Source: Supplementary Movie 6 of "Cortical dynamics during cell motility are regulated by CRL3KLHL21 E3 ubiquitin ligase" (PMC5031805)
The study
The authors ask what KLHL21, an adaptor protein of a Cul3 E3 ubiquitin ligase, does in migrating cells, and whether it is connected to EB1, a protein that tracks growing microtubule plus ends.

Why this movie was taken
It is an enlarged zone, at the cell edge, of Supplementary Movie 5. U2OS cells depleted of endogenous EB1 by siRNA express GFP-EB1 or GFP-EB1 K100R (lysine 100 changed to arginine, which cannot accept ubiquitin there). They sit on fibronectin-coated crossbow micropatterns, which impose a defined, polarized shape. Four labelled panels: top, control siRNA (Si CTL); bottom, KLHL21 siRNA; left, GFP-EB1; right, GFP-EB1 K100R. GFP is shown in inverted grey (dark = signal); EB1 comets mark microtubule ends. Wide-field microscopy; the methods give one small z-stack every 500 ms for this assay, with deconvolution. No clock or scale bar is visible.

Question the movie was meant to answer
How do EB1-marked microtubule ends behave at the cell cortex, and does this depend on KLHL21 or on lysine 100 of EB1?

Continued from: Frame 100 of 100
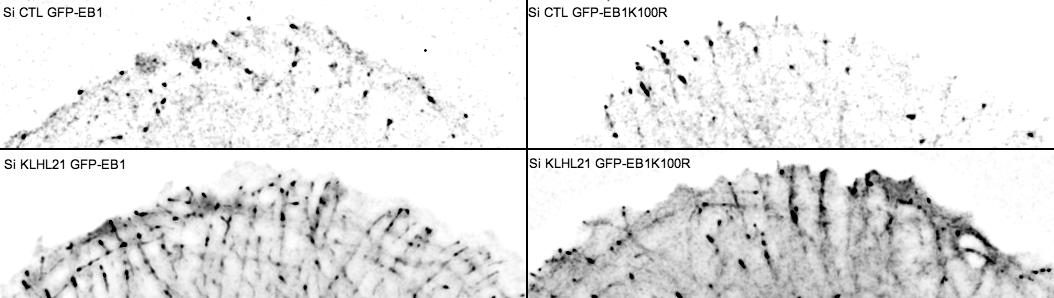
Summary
Microtubules grow toward the cortex of each U2OS cell, and EB1 marks growing ends; pausing and catastrophe both make a comet fade (PMC5383399). The clock on the uncropped Movie 5, which matches this one frame for frame, advances 2 s per frame, so the movie lasts 198 s. In the control GFP-EB1 cell, ends make short runs, lose EB1 inside or near the edge within a few seconds (frames 14-18), or glide along it (frames 10, 61 and 86). In the control K100R cell, tips line the rim from frame 1, and some rim positions keep a tip for about 100 s. Shared tracks feed one rim site, whose cluster loosens and re-forms (frames 39-100, about 76-198 s). Holding is finite, and bright EB1 along the rim falls by nearly half by the end, through fewer tips or bleaching. With KLHL21 depleted, K100R streaks at the scallops persist while interior comets move. A long GFP-EB1 streak stays compact to about frame 77, then thins and beads; a second one forms on the opposite shoulder around frames 60-64 and outlasts it.

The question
Partly. About four fifths of the moving ends I could follow near the control edge run along it, against about one fifth with K100R, whose ends mostly meet the edge head-on. By one measure, 36% of K100R tip sightings near the edge belong to tips staying put for at least 20 s, against 11% in control, 38% with KLHL21 depleted and 46% with both. In the control K100R cell this stationary EB1 is confined to the rim. In the depleted cells bright stationary EB1 is also commonest near the edge, but weaker EB1 sits still along interior fibres too, so part of the signal may be lattice binding. A second pair of cells, in Movie 8, again has more stationary EB1 at the rim with K100R. This fits a model in which KLHL21-dependent ubiquitination at lysine 100 helps ends leave the cortex or lose EB1. No clear additive effect appears. One cell per condition, uneven background and no shrinkage readout limit the comparison; ubiquitination itself is not visible, and refilling of a site can look like holding.

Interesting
First, K100R resembles tight cortical tethering. In HeLa cells, plus ends tethered near focal adhesions grow slowly but persistently and perpendicular to the edge, and disrupting the LL5β/CLASP/KANK1 cortical complexes makes them grow faster and parallel to it (PMC4995097). K100R ends may therefore be slowly growing rather than stopped, which would explain why they keep EB1. I am fairly sure of the pattern, not of the cause. Co-image paxillin and KANK1 or LL5β, then deplete the capture proteins in K100R cells and see whether ends turn parallel.

Second, ends in the depleted GFP-EB1 cell, and perhaps in the control GFP-EB1 cell, align along an arc. Another GFP-EB1 cell on this pattern has transverse actin arcs behind its edge (Movie 8), so an arc could deflect or stop microtubules here. Moderately sure of the pattern; actin in these cells is a guess. Image actin live in the same cells and inhibit myosin II.

Third, both KLHL21-depleted cells show more EB1 along fibres and in the cytoplasm. KLHL21 loss could raise EB1 abundance or alter lattice binding, but higher transgene expression or different display scaling could do this too. Low confidence. Compare cells matched for GFP level, measure the tip-to-lattice ratio, and test rescue with siRNA-resistant KLHL21.

